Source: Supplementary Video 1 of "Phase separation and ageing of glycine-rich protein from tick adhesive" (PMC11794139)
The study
Hard ticks secrete a protein-rich saliva that hardens into a cement cone anchoring them to the host. The authors study one glycine-rich saliva protein from Ixodes scapularis, made by chemical peptide synthesis without its signal peptide (tick-GRP77, 77 amino acids), and test in vitro how it behaves under different conditions.

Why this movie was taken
It is the basic droplet evaporation assay, meant to mimic water loss from saliva. No cells are present. A 2-µl sessile droplet of 32 µM tick-GRP77 in phosphate-buffered saline (which contains salts), pH 7.4, dries on a glass slide at room temperature. It includes 5 mol% of the protein labelled with Oregon Green 488; green reports where labelled protein is. Two panels: bright-field left, green fluorescence right, apparently the same field at the droplet boundary (the near-vertical line toward the right; the liquid is probably to its left). Inverted microscope, oil objective. Printed clock 0 to 1395 s, 280 frames, so about 5 s apart; whether 0 s is the moment of deposition is not stated. Scale bar 10 µm.

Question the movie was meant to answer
Does the protein's distribution or the solution's appearance change near the droplet boundary as it dries, and if so when, where and how?

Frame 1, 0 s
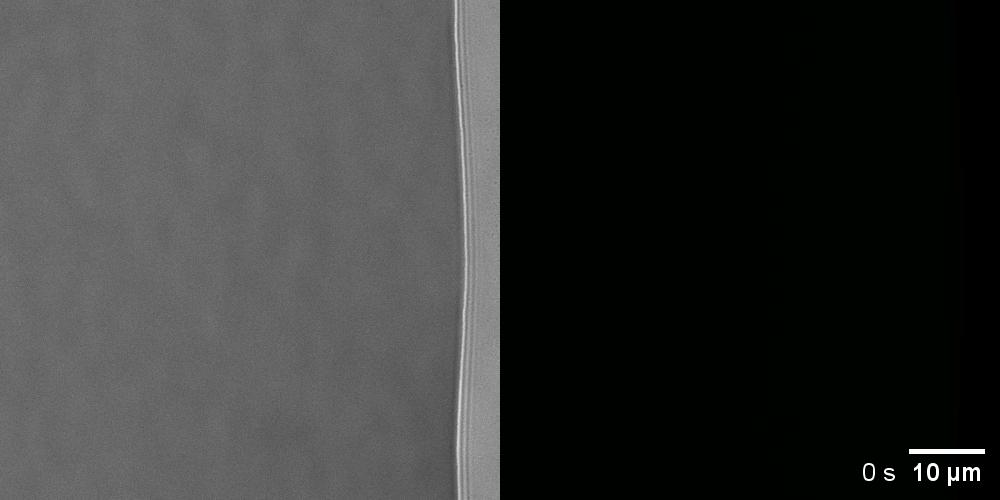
Ticks anchor themselves with saliva that sets into a cement cone, and this cell-free droplet reduces that process to one glycine-rich saliva protein, tick-GRP77, in buffered salt solution losing water to the air. Such proteins are typically flexible chains, and whether they stay dispersed depends on how their contacts with each other compare with their contacts with water; crowding and salt can both shift that balance.

Drying raises protein and salt concentrations together. In other sessile droplets with a pinned edge, water leaves fastest at the thin rim, and replacement flow carries solutes outward, so the rim is where any change would probably begin. The movie asks whether tick-GRP77 merely accumulates there, or also separates into dense liquid, gel or solid aggregates; salt crystals are another possible product.

For now the protein appears dissolved. The solution inside the contact line is smooth in bright-field, with no resolvable droplets, particles or crystals, and Oregon Green signal is barely above black, with only a trace ending near the edge and no bright rim or spots. Only about 1.6 µM of the protein carries dye, and the display is probably scaled for brighter signal, so darkness does not mean absence. Clusters below optical resolution cannot be excluded.

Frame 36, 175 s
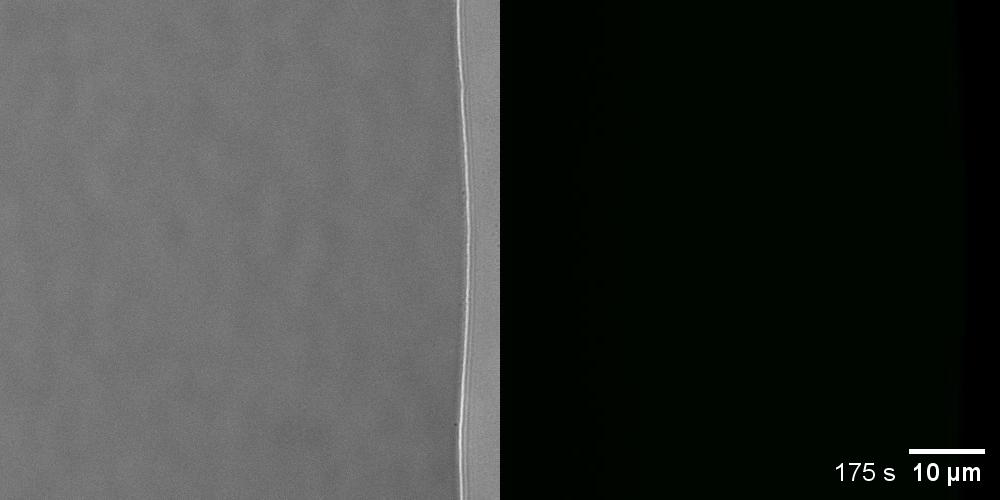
Dissolved tick-GRP77 is probably beginning to concentrate toward the droplet's edge. Oregon Green signal, nearly absent at first, rises faintly just inside the contact line by about 115 s, and by 175 s a similar level extends over most of the imaged liquid. That inward spread need not mean protein is moving inward: if concentration climbs everywhere but fastest at the rim, the detectable zone widens from the edge. The contact line stays essentially pinned, which favours the outward replacement flow proposed earlier. A small focus change could also alter so weak a signal, though the edge-first order fits enrichment better.

The protein still shows no resolvable phase separation: the interior remains smooth, and the green signal is diffuse, without spots. A few tiny dark specks have appeared on the contact line, one persisting since about 30 s, but they have no matching fluorescence, so they could be debris, salt or surface pinning points as easily as protein.

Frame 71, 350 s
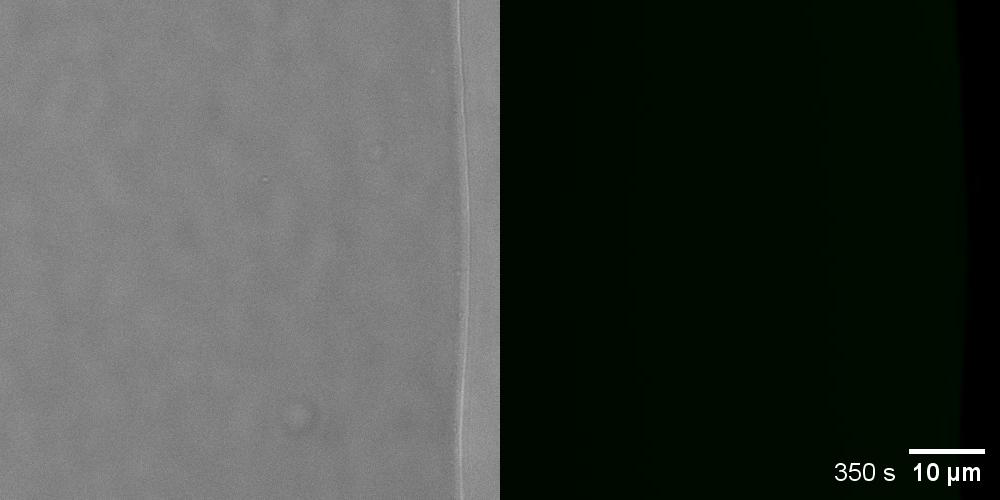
Tick-GRP77 continues to build up in the drying liquid, still as a diffuse solute, while particles reveal the flow that can carry it. The Oregon Green signal now fills the imaged liquid, is faintly strongest toward the edge, and stops sharply at the contact line. Thinning of the liquid and focus also affect so weak a signal.

The first discrete bodies appear inside the liquid: isolated, blurred rings a few micrometres across, from about 205 s. They are moving. One, followed from 295 to 350 s, drifts about 10 µm toward the edge, roughly 0.2 µm/s, and a second small ring also moves edgeward. That directly supports the outward replacement flow proposed earlier, running throughout this stretch rather than only at the rim. None has a matching fluorescent spot, so they are probably debris carried by the flow; early protein-rich droplets remain possible, and phase separation is not shown.

The contact line stays pinned but loses about a third of its contrast in a single 5 s step near 265 s. A rim flattening gradually would not change so suddenly, so this is probably a focus shift.

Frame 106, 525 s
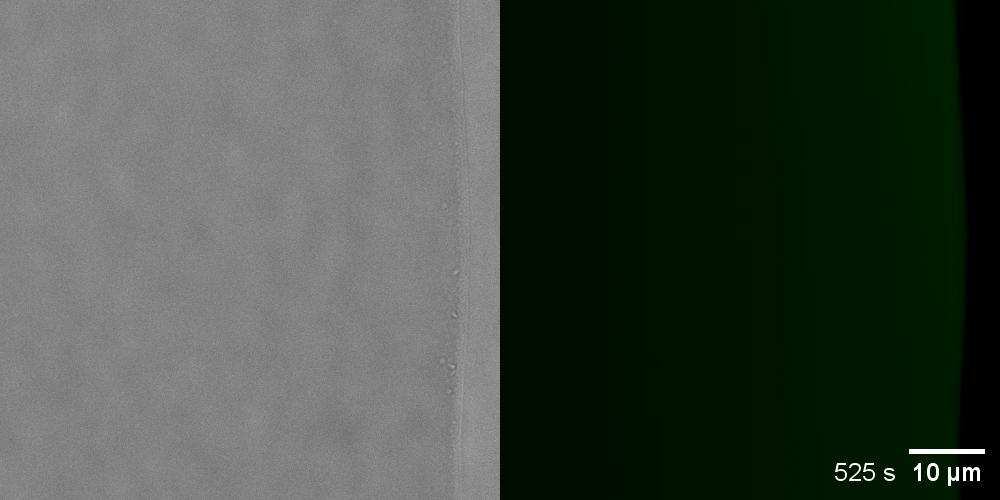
Outward flow is now visibly delivering material to the drying rim, and tick-GRP77 enriches there. From about 410-440 s, Oregon Green signal climbs faster and forms a smooth gradient, dim in the interior and strongest about 2 µm inside the pinned contact line. If the liquid thins toward its edge, as a sessile droplet should, the real concentration gradient may be steeper than it looks. Protein arriving faster than diffusion returns it is the likely cause.

Particles show the transport. The ring followed earlier speeds up as it nears the edge, covering about 20 µm in the 30 s to 380 s, and lodges at the contact line, where a speck then sits. A second ring makes a similar run from 415 to 450 s at about 0.7 µm/s. Acceleration toward the edge is what flow in a thinning wedge should produce.

By 525 s a string of particles, mostly a micrometre or less, lines the inside of the contact line with finer grain between them. At least some were therefore swept in rather than formed there. The finest could still be protein condensates or salt, but no matching fluorescent spots appear, and phase separation is not shown.

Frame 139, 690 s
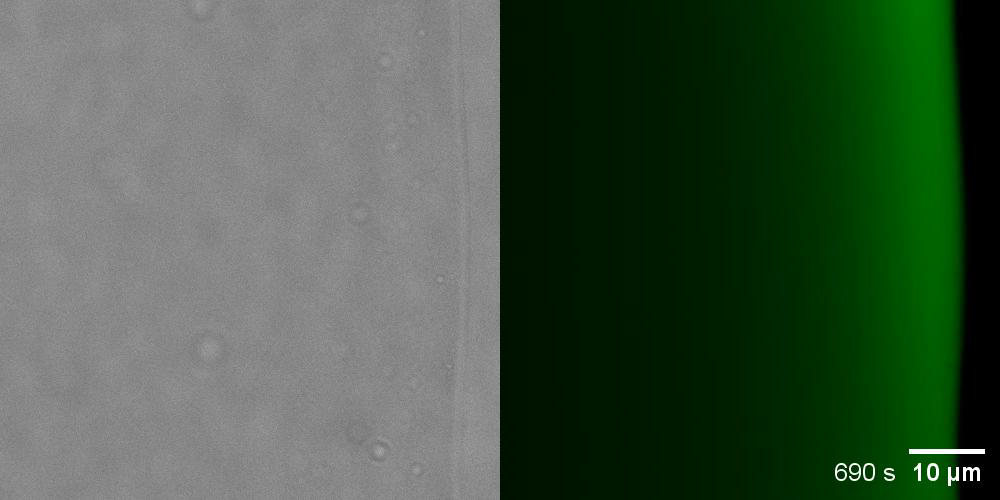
Tick-GRP77 is now accumulating rapidly at the rim. Oregon Green signal flattens between about 535 and 555 s, steps up within 5 s near 570 s, perhaps through a small refocus, and from about 585 s climbs two- to threefold on the display. It forms a band about 15 µm wide inside the pinned contact line while the interior stays dim. That contrast is hard to explain by uniform concentration through water loss and fits outward flow outpacing back-diffusion. The slight drop at the very edge probably reflects the liquid thinning to a wedge.

The flow itself is visible in the interior: one large blurred ring drifts steadily about 20 µm toward the edge from 645 to 690 s, near 0.45 µm/s, and another moves the same way.

The enriched protein still looks like one continuous solution, without bright spots or a sharp inner boundary. Most of the fine particle string at the contact line is no longer resolved, perhaps through a focus shift. More rings appear 3-15 µm inside it; several hold position from 635-660 s, so they are probably stuck or in slow liquid. Early condensates are plausible, but without matching fluorescence, trapped debris remains possible.

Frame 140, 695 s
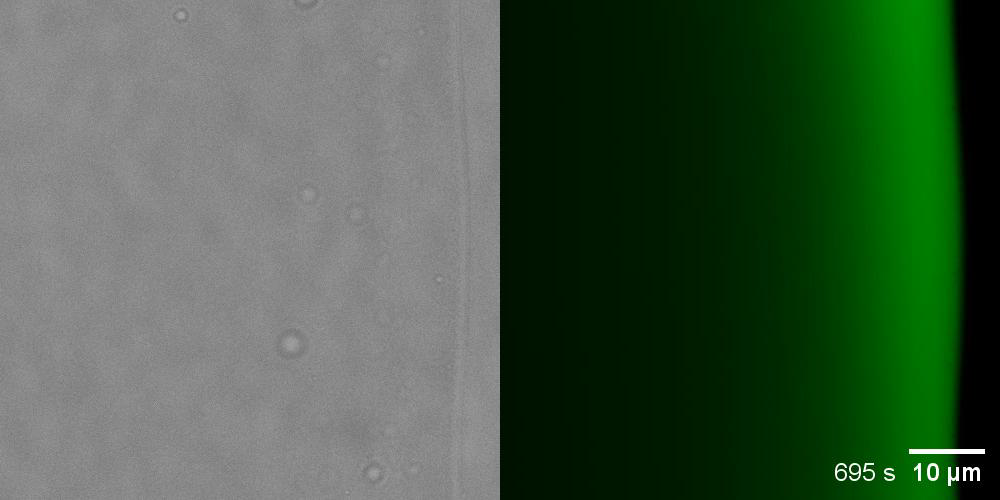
Tick-GRP77 appears to gain suddenly at the rim: between two frames the Oregon Green band brightens by about a fifth on the display, while the interior hardly changes and the contact line stays pinned. Its peak also moves slightly inward, as expected if arriving protein outpaces back-diffusion.

The same interval gives a parallel jump in the outward-moving particles. The large ring followed since 645 s, and a second near it in speed, are now 11-14 µm nearer the edge and in sharper focus, whereas particles already fixed near the rim have not moved. Taken at face value that is 2-3 µm/s, about five times the drift seen until now. A brief surge of flow could do this, but protein and particles jumping together, with a change of sharpness, suggests more simply that the focus was reset and more time passed than the 5 s on the clock. At the earlier drift, 11 µm would need about 25 s. Either way the particles move toward the rim.

The enriched protein remains smooth, without bright spots or a sharp inner boundary, so phase separation is still not shown.

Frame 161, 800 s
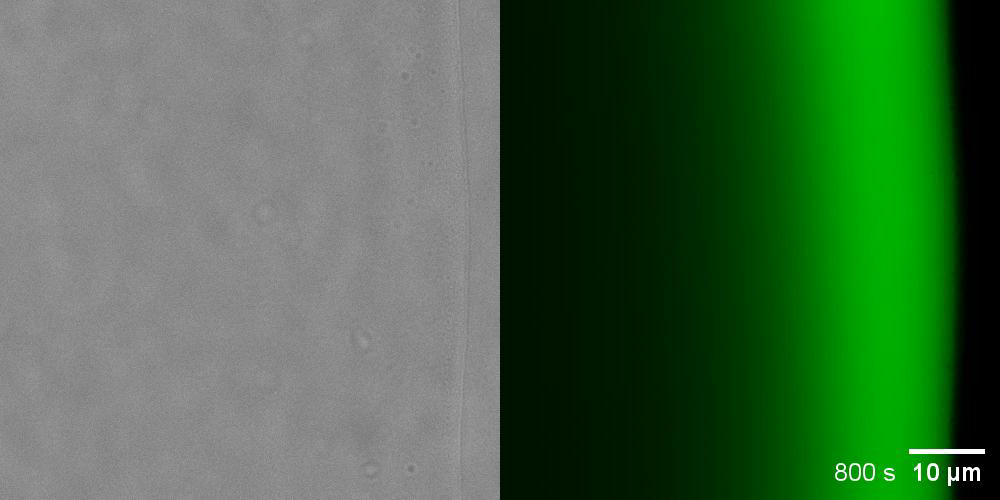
Tick-GRP77 now builds a broadening reservoir at the rim. After little change to 710 s, Oregon Green signal climbs again, and by 800 s the bright band has widened from about 16 to 20 µm while the contact line stays pinned. Its peak also retreats inward, from about 5 to 10 µm inside the edge. The simplest reading is that protein keeps arriving faster than it diffuses back, while the outermost liquid thins, so less dye is seen there; self-quenching is possible.

Outward flow persists but the liquid near the rim no longer carries particles to the edge. The large ring drifts outward about 9 µm from 695 to 730 s, near 0.25 µm/s, then halts some 13 µm inside the edge. Earlier rings sped up and reached the contact line, so this one has probably met more viscous, protein-rich liquid or stuck to the glass.

From about 765 s, small dark specks appear within the protein-rich band, several by 800 s, with fine grain along the contact line. They are candidate condensates, but salt or debris remains possible: the fluorescence is still smooth, so phase separation is not yet shown.

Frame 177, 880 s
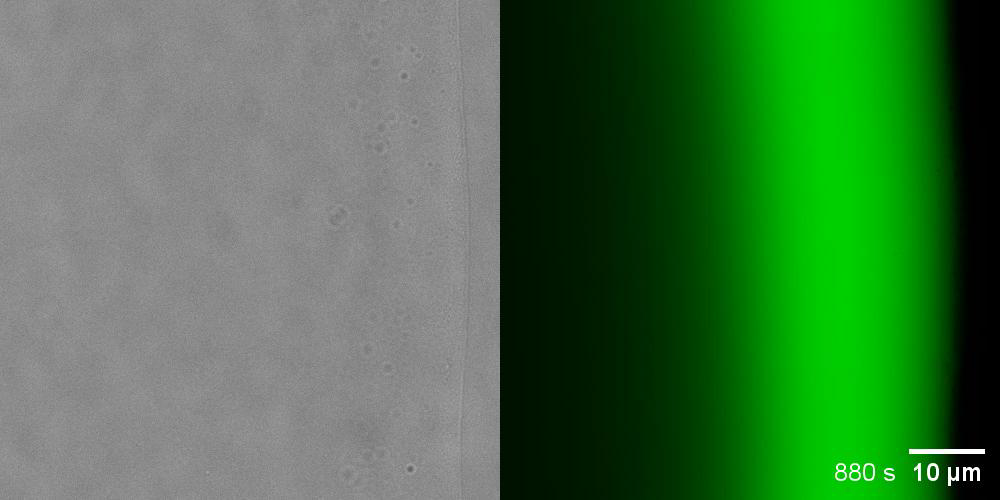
Tick-GRP77 now peaks progressively farther from the edge. While the contact line stays pinned, the Oregon Green maximum shifts from roughly 10 to 17 µm inside it and brightens by about a sixth, mostly after 825 s. The outermost zone appears to dim, so this is more than a band widening. Thinning of the outer liquid probably contributes, as do self-quenching in very concentrated protein or gelling at the rim that blocks further inflow; none is settled here.

Outward transport seems to continue: one ring, if it is a single particle, drifts outward at about 0.2 µm/s, slows, and holds 16 µm inside the edge from 855 s, consistent with rising viscosity or sticking to glass.

More small round bodies appear 8-16 µm inside the edge, while earlier specks stay fixed, so their zone spreads by addition. Its spread alongside the protein band strengthens the case for condensates, but the fluorescence remains smooth, so phase separation is still unproven.

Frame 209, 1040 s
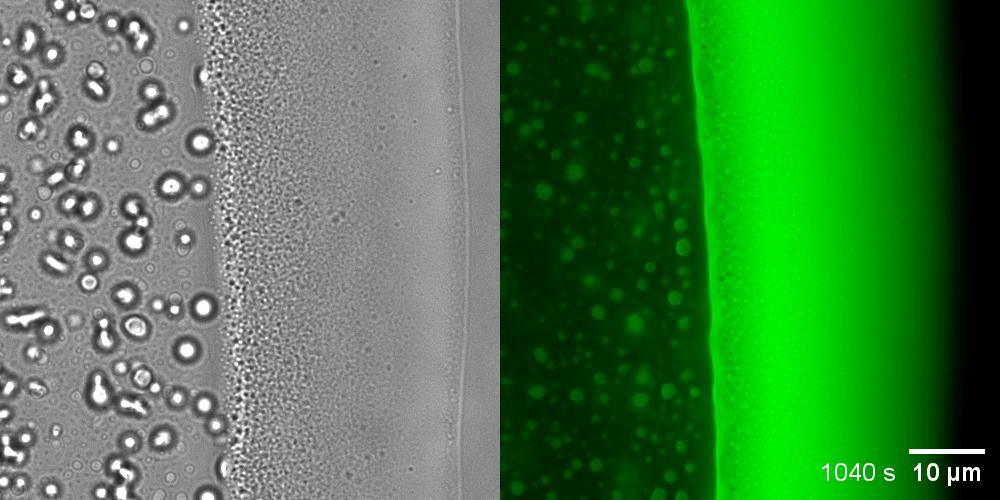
Tick-GRP77 has now phase-separated, in a sequence that starts at the inner margin of the protein-rich rim. The solution is smooth at 905 s. At 910 s a sharp boundary appears about 35 µm inside the pinned contact line, with no bodies on either side. From 920 s close-packed bodies form beside it, on the interior side, and the zone spreads inward, crossing about 23 µm by 940 s, near 1 µm/s. Round Oregon Green spots there show protein-rich condensates; rising salt probably tips the liquid over, and in a companion movie concentrated phosphate alone produces tick-GRP77 condensates. The rim stays one continuous dense phase, perhaps already too concentrated to demix.

The condensates behave as liquid at first: bodies touching the rim flatten into lenses and merge with it by about 990 s. In the interior their number falls by about a third in fluorescence, more in bright-field, while many enlarge, which fits fusion or ripening. Many strongly refracting ones lack a fluorescent match, perhaps lying at another height.

From about 965 s the dense phase itself turns grainy, coarsest at the interface and fading edgeward, with dark pits and bright dots: probably secondary demixing as salt rises.

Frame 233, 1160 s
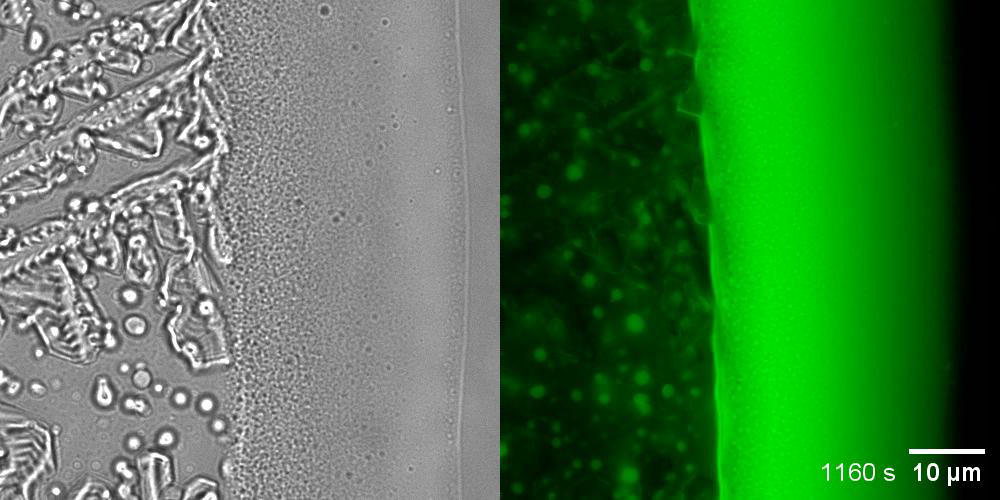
Salt has now crystallised in the protein-poor interior, while the tick-GRP77-rich rim excludes the crystals. For about 80 s the two-phase system barely changes. At 1135 s branched, angular crystals enter at one end of the imaged interface, and within 5 s they span most of the interior, advancing some 35 µm, at least 7 µm/s. By about 1150 s growth is over. Such a burst suggests a supersaturated solution that finally nucleated, probably outside the field; which buffer salt crystallised is unknown. Drying polyelectrolyte drops likewise leave a polymer ring with salt dendrites inside (PMC8347912).

The crystals stop at the interface. High viscosity or little free water in the dense phase could block them. Oregon Green signal traces thin lines along some crystals and angular tips a few micrometres long at the interface, so protein probably wets crystal faces or is pushed aside, and the dense phase's margin still deforms.

About a third of the refracting bodies stayed elongated or paired before crystallisation. In a companion movie on coated glass, two condensates of several micrometres fuse and round up in about 6 s, so these are probably stuck to the bare glass, or have become very viscous or solid.

In the dense rim, from about 1120-1130 s, a few faint specks darken abruptly, each on its own.

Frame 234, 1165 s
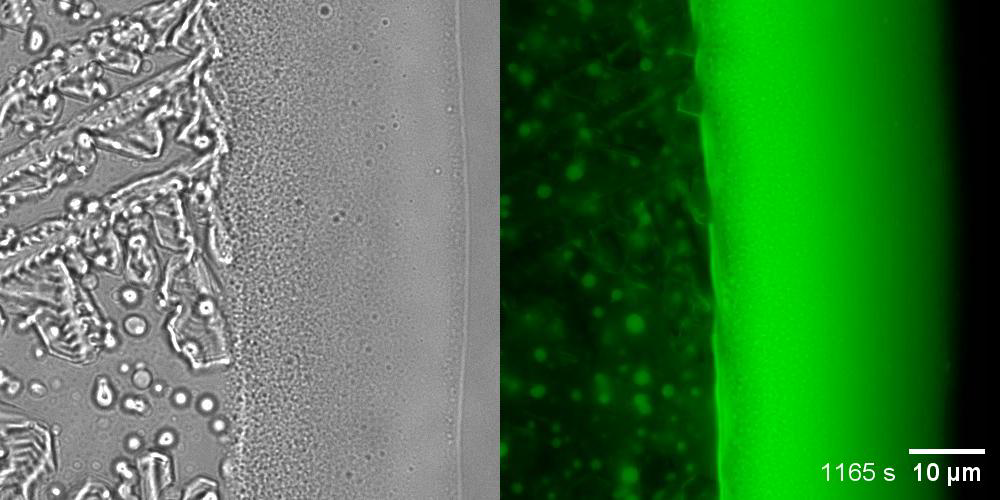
Salt crystallisation has nearly stalled. Over these 5 s the crystals keep their outlines and still stop at the interface with the tick-GRP77-rich rim, while a few near the interface gain faint internal lines, perhaps from thickening or surface growth. The fast burst has probably used up most of the local supersaturation, leaving further growth to wait for evaporation, though one interval is too short to be sure.

The condensates between the crystals hold their shapes and positions, and the protein threads and tips at the interface do not retract. Fluid, unpinned protein might be expected to relax, so this fits high viscosity or attachment to crystal faces.

The dense rim keeps its graininess, and Oregon Green signal there dips by only a few percent, which bleaching, focus or flicker could explain. Faint specks near the pinned contact line look slightly clearer, but that is too weak to count as new demixing.

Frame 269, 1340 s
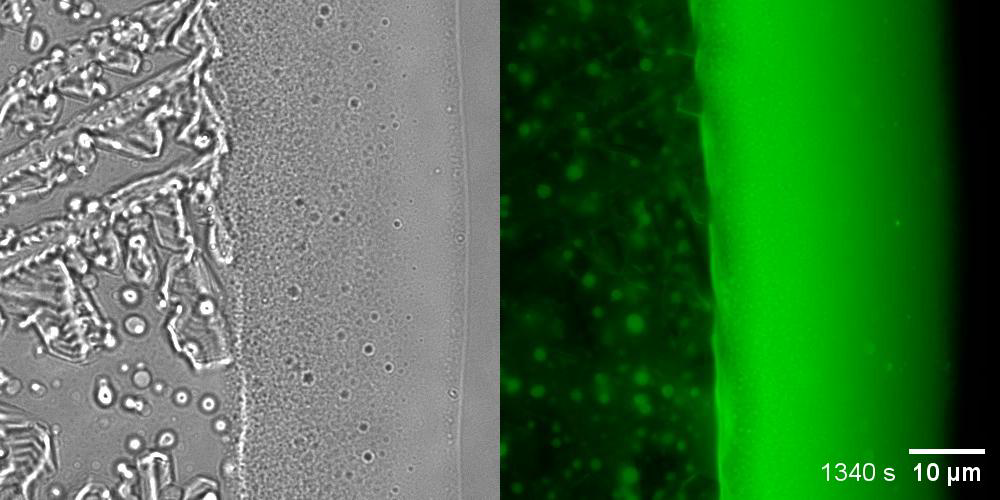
The interior now looks arrested while the dense tick-GRP77 rim still changes from within. From 1165 to 1340 s the salt crystals keep their outlines, the interior condensates neither fuse nor round up, and the protein tips at the interface do not relax. That fits exhausted local supersaturation and very viscous, gelled or attached protein.

In the rim, round bodies 10-23 µm inside the pinned contact line turn strongly dark, one after another. Most were faint specks at the same sites before, some since before demixing. Each switches within 5-10 s: several together near 1175 s, others singly until about 1260 s, with rare ones later, while neighbours a few micrometres away do not change. A focus shift alone would not pick out single bodies, so these are probably local events. Trapped pockets of salt solution crystallising independently would explain the scattered timing; small cavities opening in a stiff, drying matrix would too. Their dark centres are opposite to the interior condensates. Afterward they stay fixed. A few carry faint Oregon Green discs, and one a bright dot, so some bind or hold labelled protein.

Oregon Green signal in the rim declines by roughly 8%, mostly by 1200 s, without visible outflow; bleaching, self-quenching or focus explains this better than protein loss.

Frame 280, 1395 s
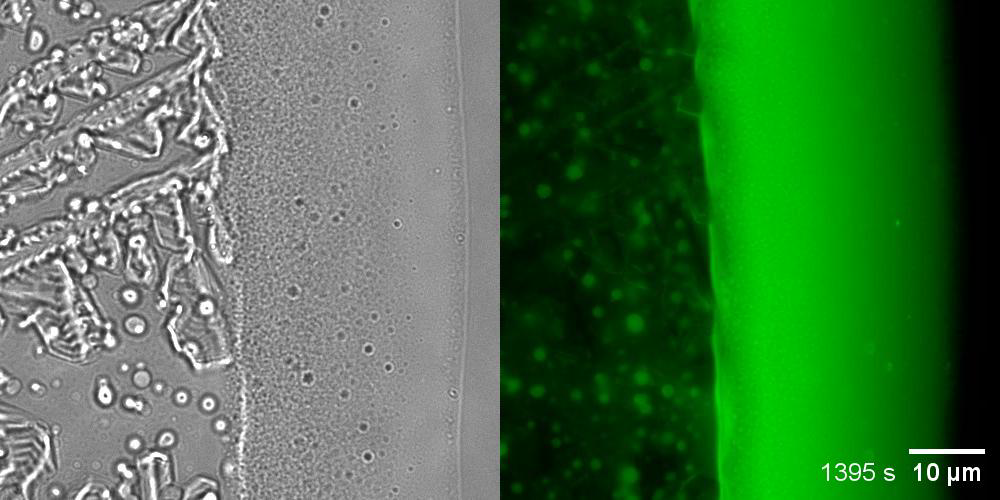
The system stays almost arrested to the end of the movie. Between 1340 and 1395 s, the salt crystals, the condensates between them, the bodies fixed in the dense rim and the tick-GRP77 tips at the interface keep their shapes and positions, and Oregon Green signal changes no more than it flickers. The one small exception is another speck in the rim that darkens near 1365 s, so whatever alters those bodies has not quite finished. The brighter dots in the rim persist in place, so they are trapped structures. Either drying has become very slow here, or the remaining water loss no longer moves material visibly. Stillness alone cannot separate a gel or solid from a very viscous liquid. In companion bleaching movies of condensates made with phosphate, a fresh one recovers partly within minutes and an 18-hour-old one barely, so slow stiffening is plausible, but this drying rim was not tested.

Overall, the movie shows outward flow and tick-GRP77 enrichment at the pinned edge first, then demixing that begins at the rim's inner margin and sweeps inward, leaving condensates and a continuous dense rim, and finally salt crystallising outside that rim. Whether this represents a step in cement hardening remains an inference, since real saliva contains many other proteins.

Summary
Tick-GRP77 starts as a dissolved, probably flexible chain, and drying raises protein and salt together until neither stays dispersed. At 0 s the solution is smooth and Oregon Green signal is near black. Signal rises faintly from about 115 s, then forms an edge-weighted gradient from 410-440 s. Particles show the cause: they drift outward at 0.2-0.7 µm/s, the early ones speeding up and lodging at the contact line at 380 and 450 s. From about 570 s a bright rim band builds, widens from about 16 µm at 710 s to 20 µm by 800 s, and its peak retreats inward by 880 s, while particles now halt inside the rim. At 910 s a sharp boundary appears about 35 µm inside the edge; from 920 to 940 s a zone of condensates spreads from it across the interior. The continuous dense rim turns grainy from about 965 s. Crystals, probably buffer salt, enter at 1135 s and fill much of the interior by 1145 s, stopping at the rim. Afterward the interior is still, so the protein is probably very viscous, gelled or attached, but bodies inside the rim switch to strong contrast one by one, mostly between 1170 and 1260 s.

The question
Yes, both change, and the movie answers when and where clearly but how only partly. Protein distribution changes first, at the edge: the gradient at 525 s and the band at 800 s, while the bright-field solution is still largely smooth. Appearance changes later and abruptly: the boundary at 910 s, then condensates spreading inward to 940 s; crystals follow at 1135-1145 s. The 1160 s frame shows all three products together. Outward flow is seen directly in the particles; that it carries the protein is inferred. The joint jump of particles and signal at 690-695 s suggests the clock missed some time, so rates across it are unreliable. Salt and protein effects cannot be separated here, though companion movies of the same protein show condensates forming against phosphate and demixing sweeping inward in a more concentrated droplet. Fluorescence reports labelled protein through changing liquid thickness. Arrest to 1395 s does not establish gelation or a solid.

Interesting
First, the boundary forms before any droplet, and demixing sweeps inward from it at about 1 µm/s while the rim stays one phase. Condensates at the boundary flatten and merge with the rim by about 990 s, so both were liquid then. The rim may have crossed the phase boundary on its protein-rich side; moderately confident. Mapping tick-GRP77 phase behaviour against protein and salt concentration, with calibrated fluorescence, would test this.

Second, the dense rim turns grainy, coarsest at its inner interface, with dark pits and bright dots. Salt entering from the interior may drive secondary demixing, leaving dilute pockets trapped in viscous protein; fairly unsure, since focus also changes the grain. Later, single bodies in the rim darken within 5-10 s at scattered times. Trapped salt pockets crystallising one by one, or cavities opening in a stiff matrix, would fit; a guess between the two. Confocal z-stacks, Raman mapping, polarised light and drying in low-salt buffer would help.

Third, crystals stop at the dense rim, and thin protein threads and tips appear beside them. The exclusion is clear; that protein wets or is pushed by crystals is a guess. Too little free water or high viscosity could block growth. Elemental mapping, photobleaching recovery before and after crystallisation, and rewetting would separate these.

